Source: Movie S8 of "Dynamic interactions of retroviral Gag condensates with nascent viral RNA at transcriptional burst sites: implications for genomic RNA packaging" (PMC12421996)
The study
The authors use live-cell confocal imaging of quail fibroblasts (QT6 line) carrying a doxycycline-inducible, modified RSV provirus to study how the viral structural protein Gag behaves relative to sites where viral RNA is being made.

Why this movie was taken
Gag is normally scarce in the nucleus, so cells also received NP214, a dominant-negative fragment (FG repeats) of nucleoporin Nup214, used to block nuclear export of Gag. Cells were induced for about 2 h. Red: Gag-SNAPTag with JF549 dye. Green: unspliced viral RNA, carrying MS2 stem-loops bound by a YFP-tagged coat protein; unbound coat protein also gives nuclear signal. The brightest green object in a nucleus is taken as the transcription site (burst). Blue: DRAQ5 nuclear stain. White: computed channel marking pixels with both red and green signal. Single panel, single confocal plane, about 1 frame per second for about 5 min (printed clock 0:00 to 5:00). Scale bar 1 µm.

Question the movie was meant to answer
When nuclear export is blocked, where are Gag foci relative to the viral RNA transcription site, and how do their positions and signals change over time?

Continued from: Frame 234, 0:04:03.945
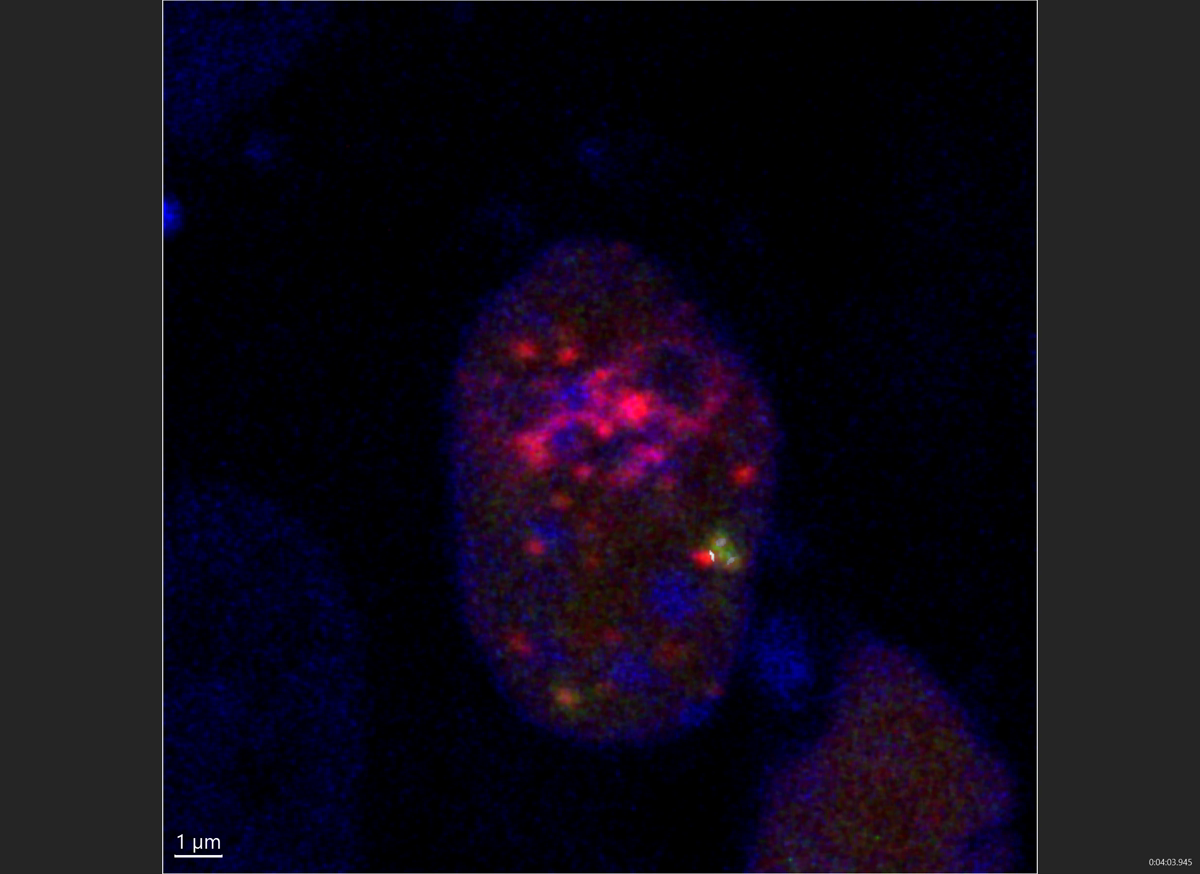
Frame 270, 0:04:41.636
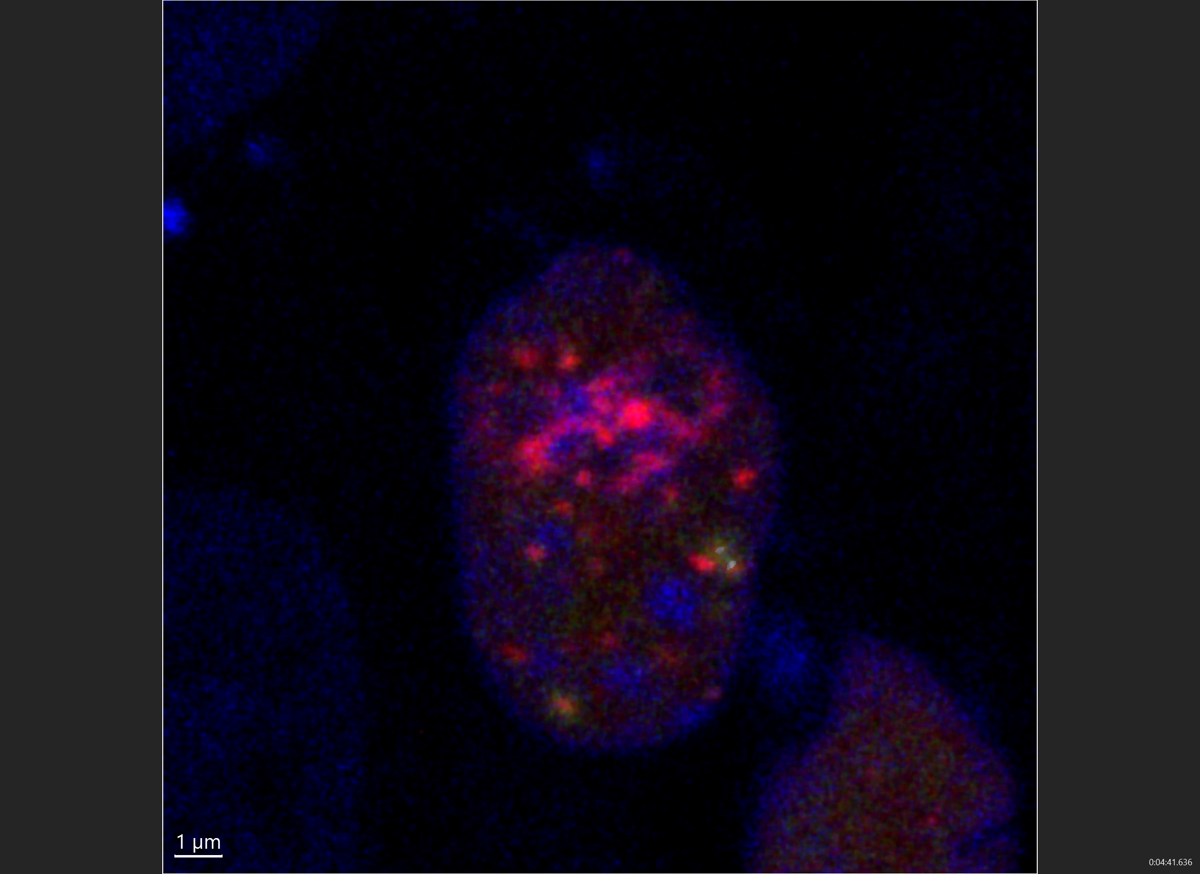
The Gag focus and viral RNA burst stay paired, but their overlap becomes less constant. Edge co-signal is a strip or patch in most frames from 4:05 to 4:31, with large patches lasting a single frame at 4:24 and 4:28. It then disappears at 4:33 to 4:36, returns at 4:37 to 4:40, and is gone again by 4:41. The burst's cores are small throughout, as expected with YFP so faded, and both are present at 4:41. The DNA body outside the nucleus is dim during some strong overlaps but also during the 4:33 to 4:36 gap, so focus alone does not account for this sequence. With YFP near the co-signal threshold, bleaching alone could make contact look rarer. The centres remain about 0.4 µm apart, and the pair's prolonged proximity has produced no fusion.

The faint YFP patch beside the dense DNA body, roughly 1.3 µm from the burst, is still there. It flickers near the noise in single frames but has been detectable since the start, and it carries a little Gag. Its contrast is easier to see now that the surrounding nucleoplasm has bleached. A small, stable RNA–Gag satellite would fit, as would a coat-protein-rich pocket; it is not RNA seen leaving the burst.

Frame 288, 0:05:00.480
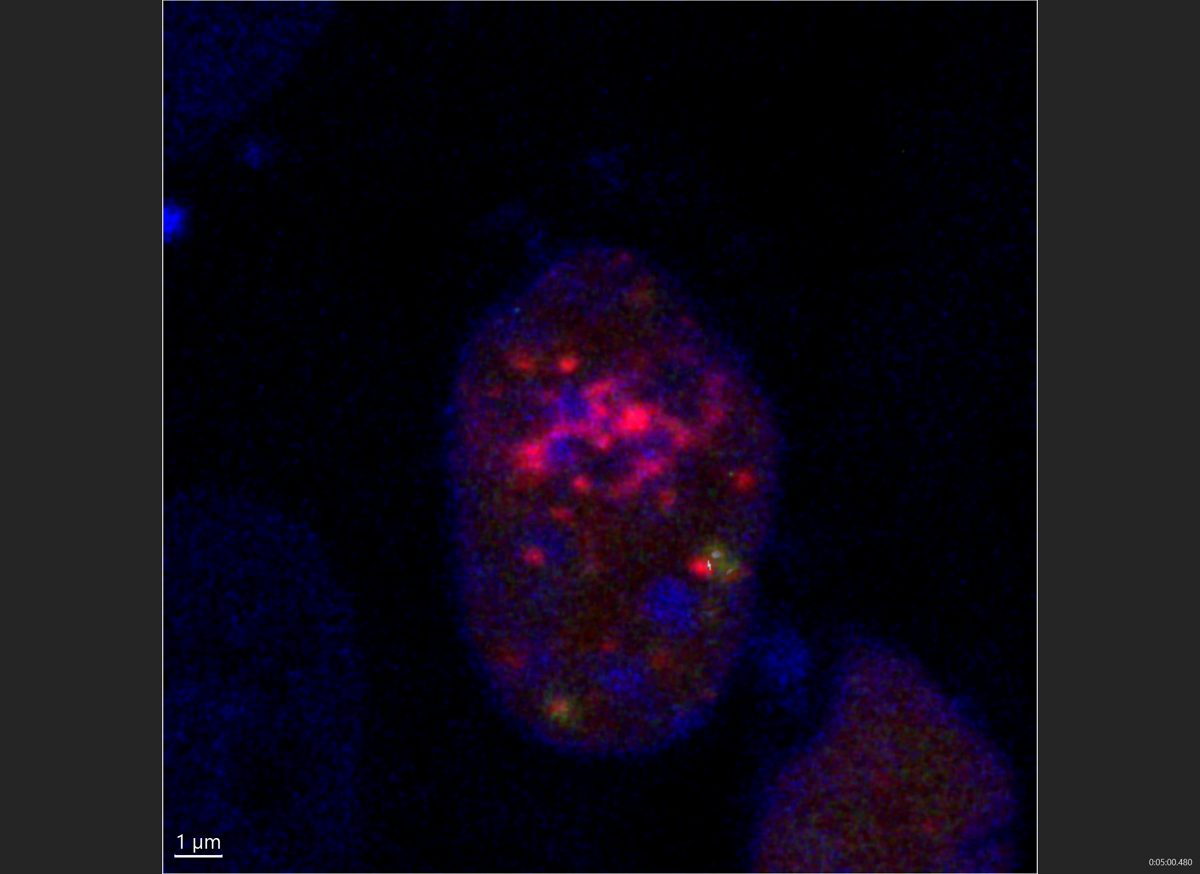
The Gag focus ends the recording still docked beside the viral RNA burst, about 0.4 µm centre to centre. Edge co-signal is now intermittent: a strip by 4:45, a compact patch at 4:51, none from about 4:56 to 4:58, and a thin strip again at 5:00. The DNA body outside the nucleus is dim at 4:51 and brighter during the gap, so tilt or focus may contribute, though one-frame flicker near the threshold would look similar.

The faint YFP patch by the dense DNA body persists at low contrast, hard to separate from noise in single frames. It has held its place relative to the burst, which argues against RNA released during the recording and favours a stable satellite.

Gag is also visible inside the burst, most clearly as a weak spot in the outer lobe that has held or gained Gag signal while the YFP there has fallen to about a third. Over five minutes, then, retained Gag stays both within and beside the active provirus's RNA, and the bright focus never fuses with it. Weak Gag–RNA binding or a shared chromatin pocket could hold it there. The distant Gag patch keeps its arrangement, so no large-scale recruitment is visible.

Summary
Host RNA polymerase II transcribes the RSV provirus, and unspliced RNA gathers YFP coat protein at the burst. NP214 should hold incoming Gag in the nucleus, where it forms foci and a larger patch. At 0:00 a two-lobed burst lies just under a micron inside the nuclear edge, with co-signal cores in both lobes and a separate Gag focus about 0.5 µm away on its inner side. Edge co-signal is rare in the first minute (about a fifth of frames), commoner from 1:15, nearly continuous from 2:50 to about 4:10 (over 90%), and intermittent again by the end (under 60%). Its second-to-second changes are mostly flicker. The bodies never fuse; they end about 0.4 µm apart. Both drift about 0.6 to 0.7 µm with the distant Gag patch and dense DNA body, mostly after 3:10, so nuclear or stage movement carries them. Burst YFP falls to about 37% of its start, nucleoplasmic YFP to about a quarter and the neighbouring nucleus to about 40%. Bleaching can therefore account for the burst's dimming, which cannot be read as transcription stopping. The adjoining Gag focus brightens by about a third.

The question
The movie answers this partly. One Gag focus sits beside the viral RNA burst for five minutes, while most Gag foci lie elsewhere. Gag also lies within the burst: a weaker spot in the outer lobe holds or gains signal while YFP there falls to a third, so spectral bleed-through does not explain it, although blur in one plane could still bring separate molecules together. Edge overlap is weakly stronger when the DNA body outside the nucleus dims, so tilt or focus explains only part of its variation. Its rise to near-constant contact parallels the focus's brightening rather than a clear approach of the bodies, so more Gag crossing the threshold is a plausible cause. Lasting proximity is the firmest result. One plane and one burst cannot establish binding, packaging or an effect of NP214. A companion movie whose title names no export block (Movie S2) also shows a Gag focus mostly 0.2 to 0.5 µm from viral RNA, overlapping in most frames, so such docking may not need the block.

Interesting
1. The large Gag patch surrounds DNA-dense bodies and dark gaps, and keeps that layout. Gag may occupy a nucleolar or interchromatin compartment; in other work, export-defective Gag enters nucleoli in some cells and forms foci partly at splicing speckles (PMC4562304). Confidence is high for the pattern, low for its identity. Nucleolar and speckle markers, plus photobleaching recovery, would test this.

2. Two fainter sites pair YFP with Gag away from the burst. One lies about 1.3 µm from it beside the dense DNA body, detectable from the start and fixed in place. The other, near the far pole, holds both proteins throughout while its Gag excess rises nearly threefold. These may be RNA–Gag complexes, but coat-protein pockets or drift through the plane could look the same. Confidence is moderate that the sites persist, low for what they are. Bleach-corrected z-stacks and RNA FISH could decide.

3. Most small Gag foci brighten, typically 1.5- to 2.5-fold above background, while diffuse nucleoplasmic Gag barely changes and the neighbouring nucleus loses about 14%. Gag may be accumulating in foci as export is blocked, or the foci may have come into better focus. Confidence is moderate for the brightening, low for the cause. Total Gag per nucleus should be measured in three dimensions with and without NP214, and an RNA-binding-deficient Gag would show whether RNA holds the focus.

